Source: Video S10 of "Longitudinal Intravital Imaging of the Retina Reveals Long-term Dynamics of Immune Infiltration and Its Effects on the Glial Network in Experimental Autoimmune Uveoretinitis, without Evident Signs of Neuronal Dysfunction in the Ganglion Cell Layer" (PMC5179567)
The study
The authors built a two-photon setup to image the retina of living, anaesthetised mice repeatedly, and used it to study immune cells, glia and neuronal calcium in experimental autoimmune uveoretinitis, an eye inflammation model.

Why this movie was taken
It is the time-lapse of a healthy, non-immunised CerTN L15 mouse under the imaging laser. Ganglion cells express TN L15, a troponin C-based FRET calcium sensor with Cerulean (donor) and Citrine (acceptor). The FRET ratio rises with intracellular calcium; the sensor is slow and reports lasting changes. Single panel, shown in a blue-to-cyan colour scale; no colour key is given. In the paper's other retinal fluorescence images, blood vessels and the optic nerve head appear as dark shadows. Volumes of about 1,400 × 1,400 × 300 µm were taken every minute; clock 0 to 19 min; scale bar 300 µm. The frames carry no mouse label, so "healthy" rests on the caption and file number.

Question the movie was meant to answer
How does the neuronal calcium signal in a healthy retina behave during two-photon imaging, over time and across the field?

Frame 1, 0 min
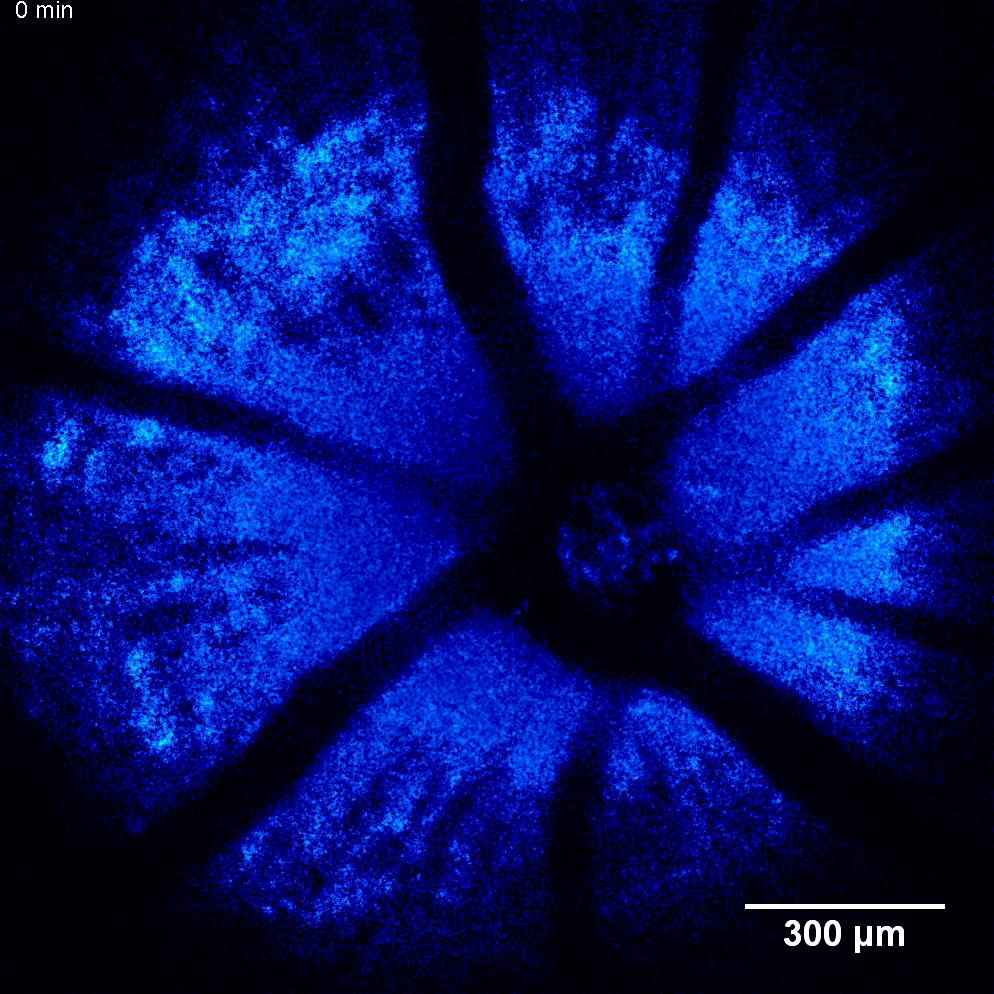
The ganglion cells of this living retina form its output layer: their axons run across the inner surface and converge on the optic nerve head, while retinal vessels radiate from the same point. Vessels and nerve head appear as dark shadows, dividing the sensor-bearing tissue into wedges, with only faint speckle inside the disc. Neurons normally hold resting cytosolic calcium near 100 nM by pumping and exchanging it out, and let it rise briefly when they fire. In TN L15, calcium binding to troponin C brings Cerulean and Citrine into more efficient energy transfer, so the ratio tracks sustained load rather than single spikes. The experiment asks whether a healthy retina keeps that balance under repeated laser scanning, which might itself stimulate photoreceptors or stress the tissue.

At the start, the signal is continuous but uneven. It is smooth and mostly low beside the nerve head, where converging axons probably dominate, and patchier farther out, with the highest patches tens of micrometres or more across, larger than single somata. These could be groups of ganglion cells with higher calcium, but uneven expression, depth or noisy ratios at the dim margins could also produce them. Without a colour key, absolute calcium cannot be read, and one frame cannot show whether the patches persist.

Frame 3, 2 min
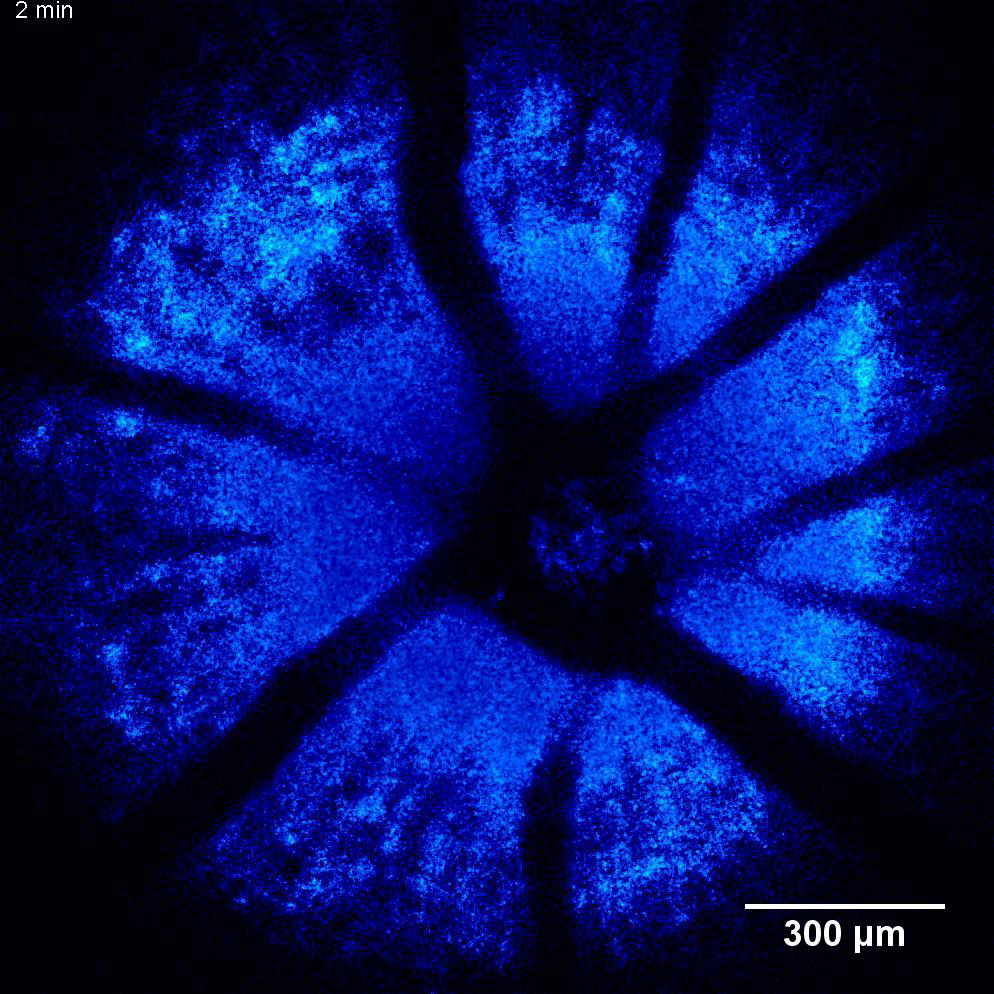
The ganglion cell layer already redistributes its signal in these two minutes, but no wave crosses it. High patches on either side of the nerve head keep their places relative to the vessels while the whole retina drifts by about 40 µm, probably through slight eye movement. Their persistence argues against pure pixel noise: they belong to the tissue, as lasting calcium differences between groups of cells or uneven sensor expression.

The largest change is in the wedge below the nerve head, beside the lower vessel, where outer tissue goes from dim to clearly patchy and its signal roughly doubles on the display scale, mostly in the second minute. Ganglion cells there could have taken on calcium. However, the tissue across that vessel gains too, the bands on the right flank rise by about a tenth, and the outer left flank loses about a third. Averaged within 500 µm of the disc, the net rise is only about a seventh. Gain on one side with loss on the other, during the fastest drift, better fits the curved retina tilting into and out of the imaged depth, though a local calcium rise remains possible.

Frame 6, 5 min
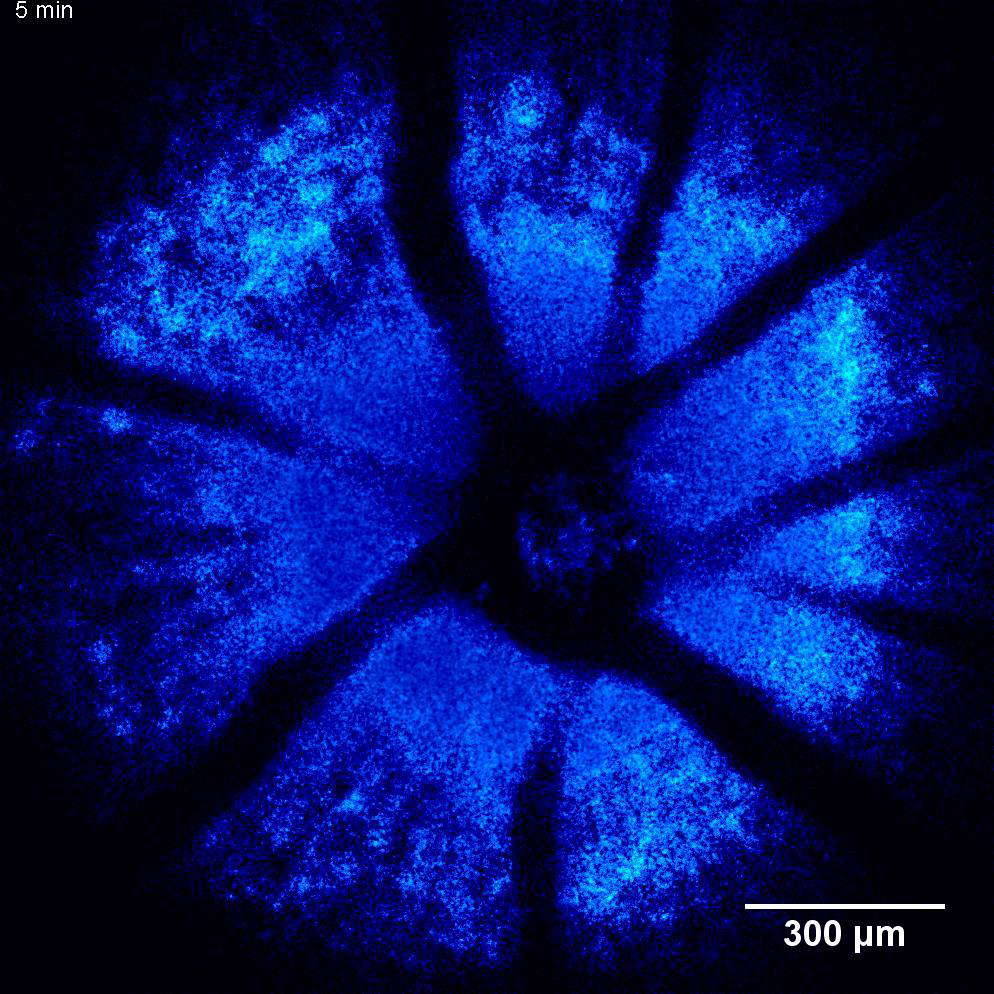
The ganglion cell layer settles into a nearly steady pattern after five minutes of scanning. High patches flanking the nerve head keep their places between the vessels, and the axon-rich tissue around the disc stays smooth and comparatively low, though it brightens slightly above and to the left. If the laser were overloading these neurons, calcium entry should outpace pumping and exchange and raise the ratio broadly and progressively. The average within 500 µm of the disc instead rises by only about 6%, nearly all in the first of these minutes, and no wave appears.

The narrow wedge beside the lower vessel completes its gain by 3–4 min, filling into a more continuous high area some 200 µm long, and then stops. Its ganglion cells may have reached a higher calcium load. However, the outer left flank fades by another quarter, the far outer part of the wider wedge fades while the part near the vessel does not, and the retina drifts about another 20 µm. A gain that stops as the drift slows again favours tilt or a depth shift, though a modest local calcium rise on top cannot be excluded.

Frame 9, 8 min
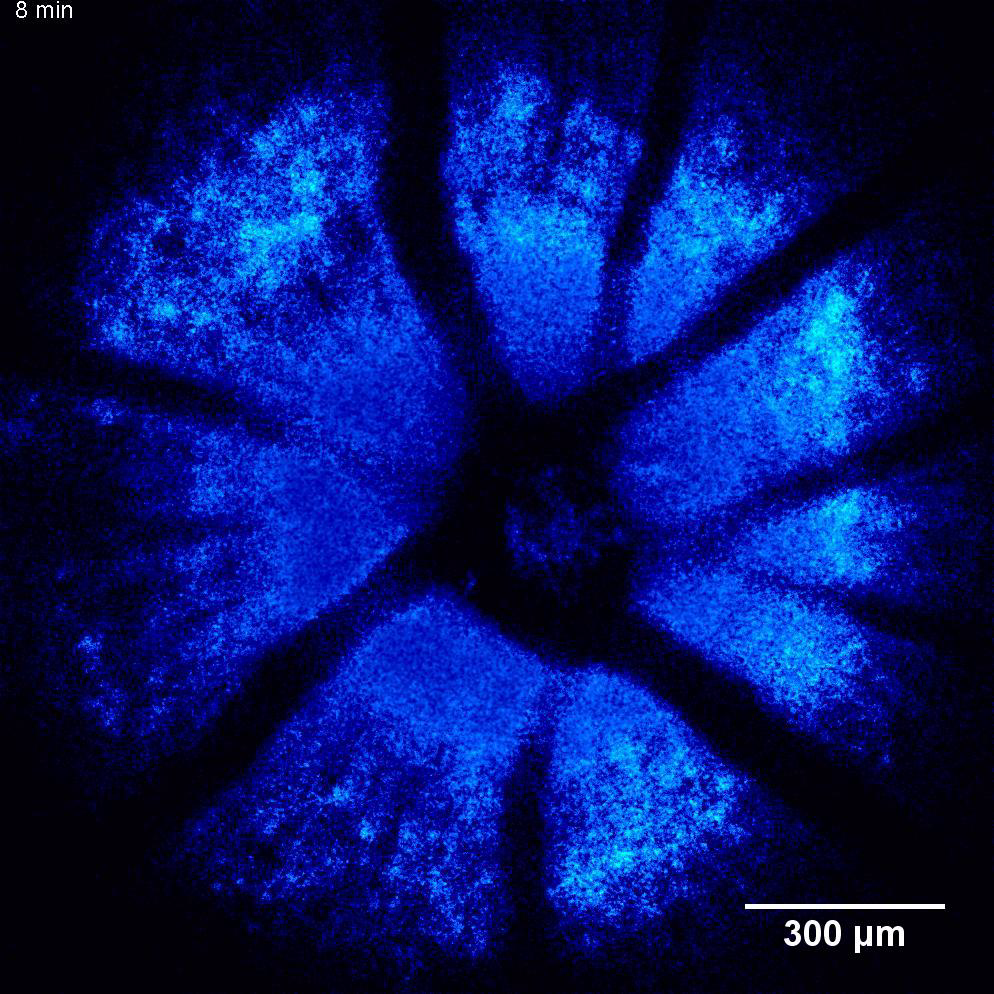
The ganglion cell layer mostly holds its sustained signal through three more minutes of scanning, with no wave or field-wide rise. The narrow wedge beside the lower vessel stays within about 4% of the level it reached by 4 min. Continuing laser-driven calcium entry should have kept the sensor climbing, so this plateau argues against progressive overload there. The wider wedge across the vessel dips by about a seventh by 7 min and regains roughly half of that in the last minute. Such a reversible change could be a brief shift in depth or a small calcium change.

High patches keep their outlines between the vessels as the retina drifts another 20 µm or so. The outer band on the nerve head's right flank is about 5% stronger, which could be a small local calcium rise or that edge tilting into better focus, while the outer left flank keeps fading.

In most wedges the signal peaks roughly 400–500 µm from the disc centre, and nearer 600 µm in the wedge above and to the left. Axon bundles probably thin out there and expose more cell bodies, though retinal curvature and imaging depth could create a similar ring.

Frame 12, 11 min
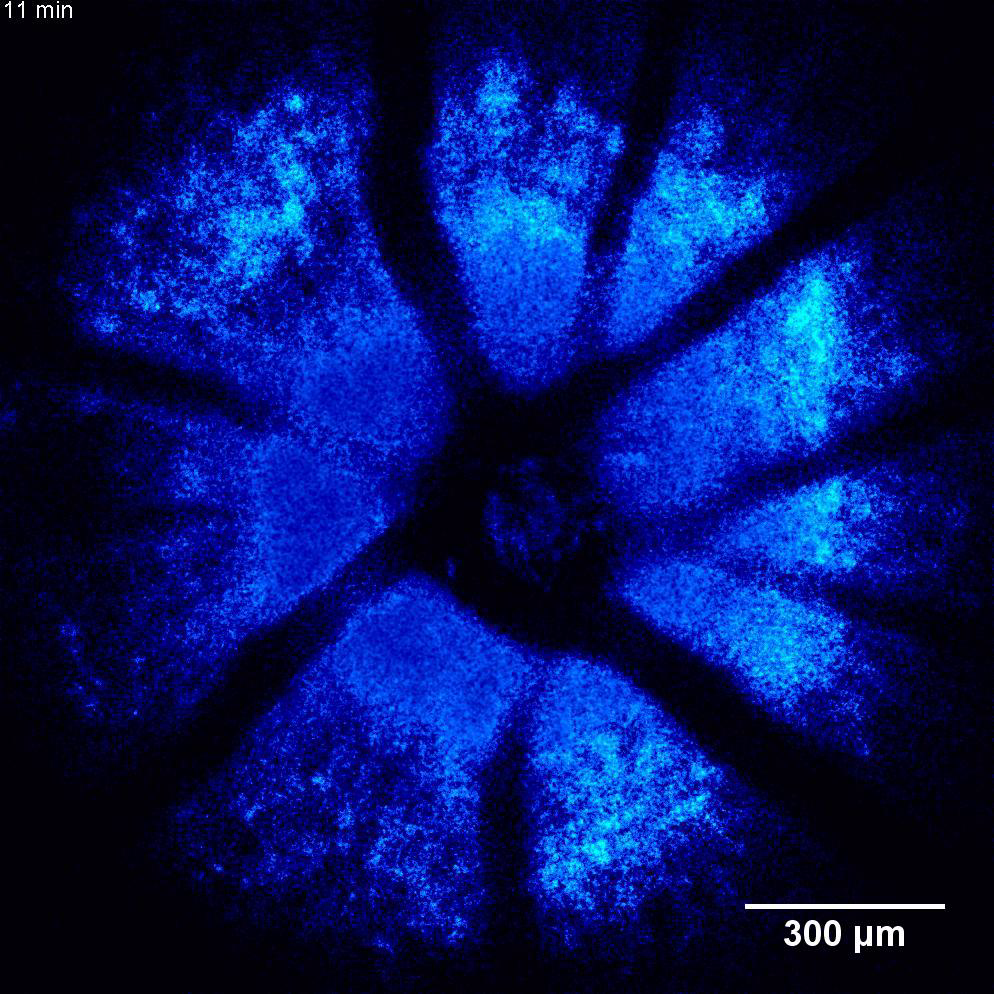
The ganglion cell layer shows no calcium wave after eleven minutes of scanning, and the axon-rich tissue around the nerve head stays smooth and comparatively low. The narrow wedge beside the lower vessel remains at its plateau, further evidence that its earlier gain was not the start of progressive overload.

The main change is on the nerve head's left flank. Signal falls by about 15% in the outer tissue above and to the left and by about a quarter farther round on the left, while the bands above and to the right gain 3–4%. The loss beyond about 420 µm leaves the smooth inner tissue with a more distinct outer border. The retina drifts about 35 µm, fastest between 8 and 10 min, when the upper-left loss is also fastest. Real calcium clearance could lower the ratio, but a one-sided loss in step with movement better fits tilt out of the imaged depth. Bleaching is an unlikely cause: in brain stem of these mice Cerulean bleached slightly faster than Citrine, which raises the ratio (PMC4463726).

Near the disc's right edge, a faint short streak persists and moves with the tissue. It is probably an axon bundle, not a calcium transient.

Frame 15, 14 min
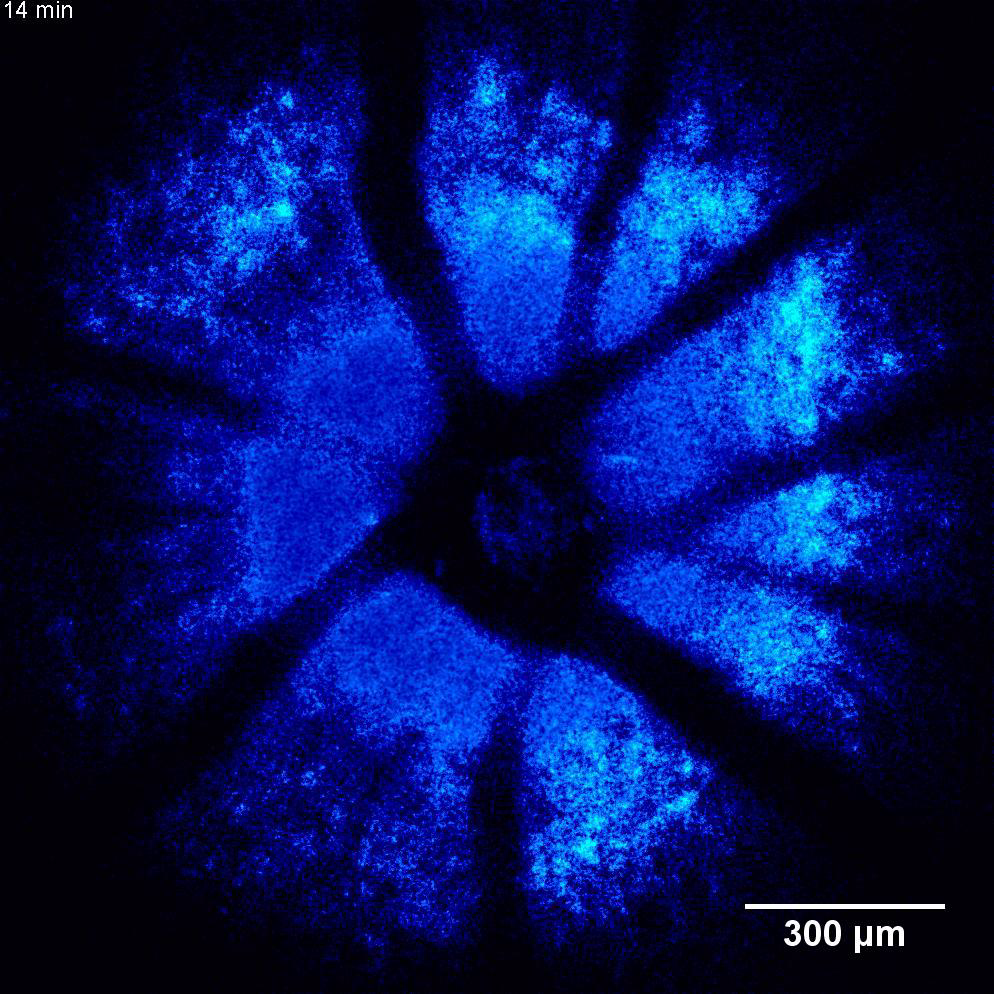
The ganglion cells still show no sign of calcium overload after fourteen minutes: no wave crosses the retina, and the smooth tissue around the nerve head stays comparatively low. The narrow wedge beside the lower vessel keeps its patches at nearly the same level, extending a plateau first reached at about 3–4 min to some ten minutes.

The slow asymmetry continues. Outer signal falls by about 16% in the retina above and to the left of the disc and in the wide wedge below it, and further on the left. On the right flank the high band holds its level, but its shoulder toward the disc dims by roughly 7% while the tissue just beyond it changes little. The band therefore stands out more sharply rather than spreading inward. That pattern does not suggest calcium spreading among neighbouring ganglion cells. With a further drift of about 16 µm, it fits a moving depth of view better than a shared response to the laser.

The streak at the disc's right edge keeps about the same contrast against its surroundings, so it still behaves like a fixed structure, probably an axon bundle.

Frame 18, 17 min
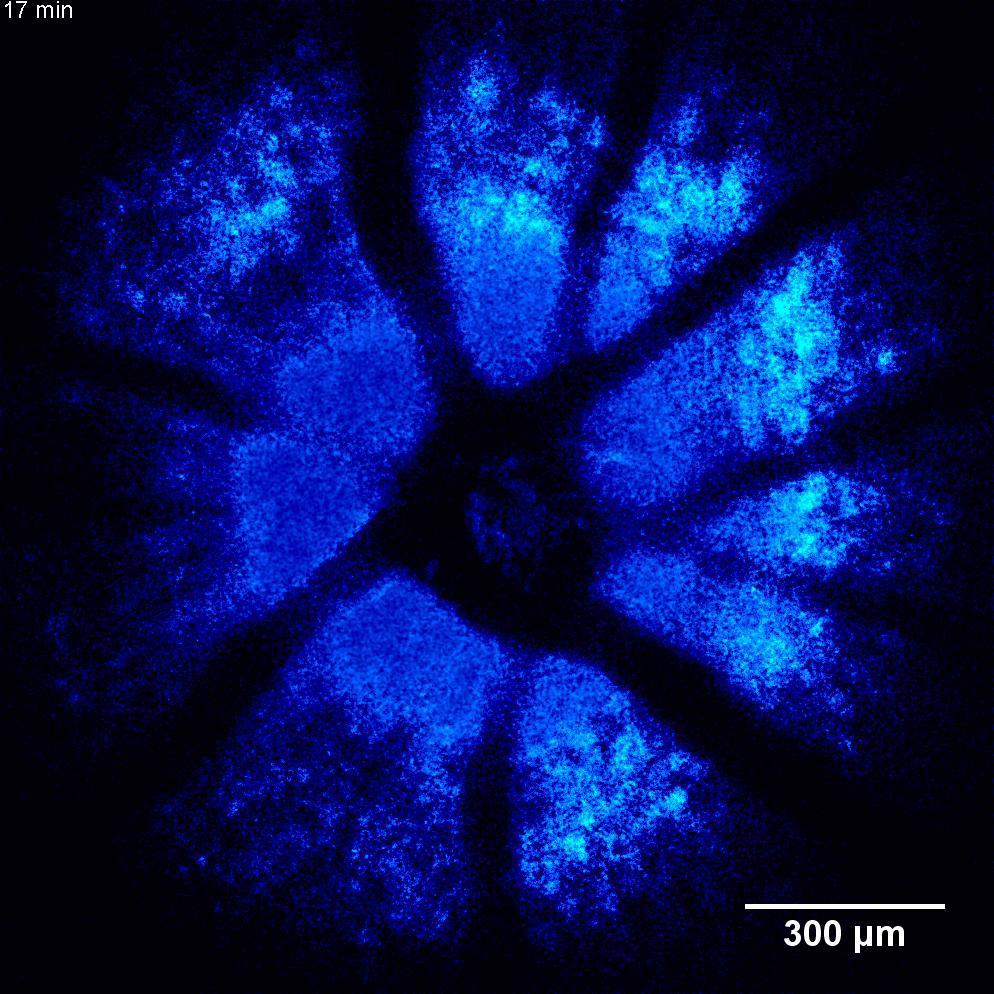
The ganglion cells continue to show no calcium wave or broad rise at seventeen minutes. The tissue beside the nerve head, probably dominated by axons, stays smooth and comparatively low. The narrow wedge beside the lower vessel eases by about 5%, so after some thirteen minutes its cells are not accumulating calcium.

One small patch does gain. At the outer end of the band above and to the right of the nerve head, an area some 50–60 µm across brightens by more than half while the rest of that band holds steady. It is large enough for a group of ganglion cell bodies, so a local calcium rise is possible. Its steady climb at the edge of a band also fits tissue coming into the imaged depth.

Elsewhere the high bands above the disc and on its right flank keep their level to within about 3% and break up into slightly crisper patches, while the outer left flank loses a little more. A sharper texture without a broad rise, alongside roughly 12 µm of drift, points to a shift in depth rather than new calcium entry. The streak at the disc's right edge is essentially unchanged.

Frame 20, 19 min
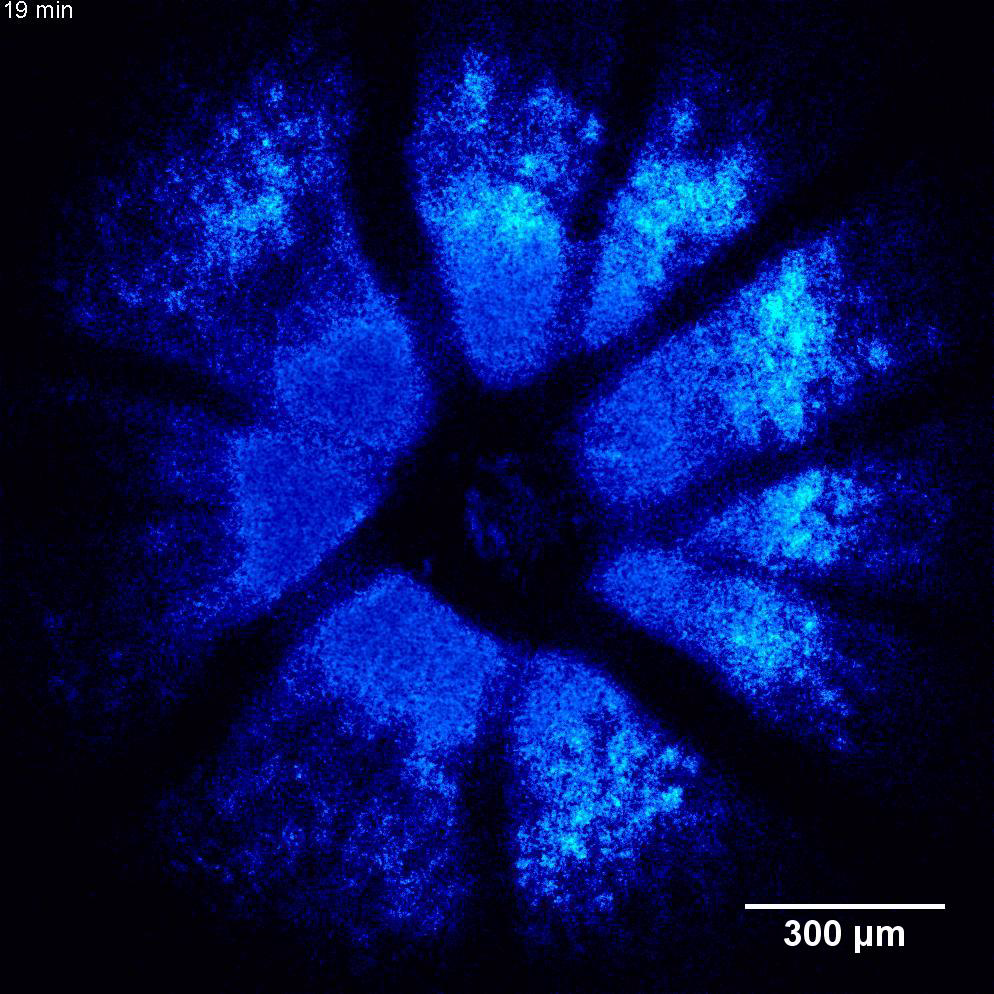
The ganglion cells end nineteen minutes of scanning without a calcium wave or late surge. The bands above and to the right of the nerve head stay within about 2% over these last two minutes. The small patch at the outer end of the upper-right band keeps its higher signal, and the narrow wedge beside the lower vessel remains about twice its starting level. Tissue drift slows to about 7 µm. The streak at the disc's right edge loses contrast, probably an axon bundle leaving focus.

The pattern is not intact across the movie. About 600 µm out on the left flank, signal falls by more than four fifths, toward the level of the vessel shadows, while the bands above and to the right gain 10–25%. Calcium clearance should leave a resting ratio, so this loss more likely means lost sensor signal, unless the display starts at rest. These lopsided changes fit a gently tilting retina better than cumulative laser injury, which should raise the ratio broadly. The limits matter: this slow sensor can miss brief firing, and without a colour key or a pre-scan baseline, calcium that was already raised at the start cannot be excluded.

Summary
Retinal ganglion cells keep resting calcium low by balancing entry against extrusion and buffering. In TN L15, bound calcium raises Cerulean-to-Citrine transfer, so the ratio follows sustained load. Their axons converge on the nerve head, where the signal is smooth and comparatively low. Farther out, where somata are probably better exposed, it is patchy and mostly highest about 400–500 µm from the disc centre.

From 0 to 19 min, no wave crosses the retina and no progressive field-wide rise develops, but the pattern redistributes strongly. The narrow wedge beside the lower vessel roughly doubles its signal by 3–4 min, then holds with a slight late decline. Bands above and to the right of the nerve head gain about 10–30% by 11–12 min, at least half of it by 5 min. The left outer retina fades by more than four fifths, and the wide lower wedge fades after 3–4 min. The average within 500 µm of the disc rises by about a fifth in the first 4–5 min, then changes little. The retina drifts about 150 µm, and the pattern changes most in the first two minutes, when drift is fastest. Tilt or depth change probably explains much of this, but local calcium gains could contribute.

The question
The movie answers partly. Between 0 and 19 min, the signal stays low to moderate near the nerve head, patchy farther out, and free of clear one-minute transients or spreading waves. That fits neurons controlling sustained calcium under the laser. It is not flat: 0 versus 3 min shows the lower-wedge gain, and 0, 11 and 19 min show right-side strengthening with left-side fading. The left loss runs most of the way to the level of the vessel shadows, as expected if the displayed value depends on signal strength. In healthy brain stem of the same mice, the ratio varied with depth-dependent signal quality where calcium was assumed uniform (PMC4463726). The paper's two uveoretinitis recordings also redistribute slowly, one by one-sided fading during about 70 µm of drift, the other by gain in one sector with only about 20 µm. Such change is therefore neither unique to this healthy eye nor simply proportional to sideways drift. Absolute calcium, brief firing and laser effects cannot be judged without a colour key, separate channels, an unscanned baseline and replicate mice.

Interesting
1. The narrow lower wedge gains signal by 3–4 min, then plateaus. Ganglion cells there might reach a new calcium set point after scanning begins, but tissue entering the imaged depth is likelier. Low confidence. In registered volumes, true FRET should lower Cerulean as Citrine rises, whereas tilt moves both together; varying laser power would test a light response.

2. Smooth tissue around the nerve head gains a sharper left border about 420 µm from the disc centre, already distinct by 11 min, because signal outside falls while signal inside holds. It could mark a change from axon bundles to somata, or a depth limit. Moderate confidence in the border, low in its cause. Post-mortem staining for RBPMS and neurofilament, matched to the vessels, would test this.

3. A patch some 50–60 µm across, at the outer end of the upper-right band, climbs slowly and then brightens by more than half between 14 and 17 min while the rest of the band holds. It may be a cluster of ganglion cells taking on calcium, or cells coming into depth. Low confidence. Single-cell resolution, repeat imaging and a calcium-insensitive Cerulean–Citrine control would separate these.

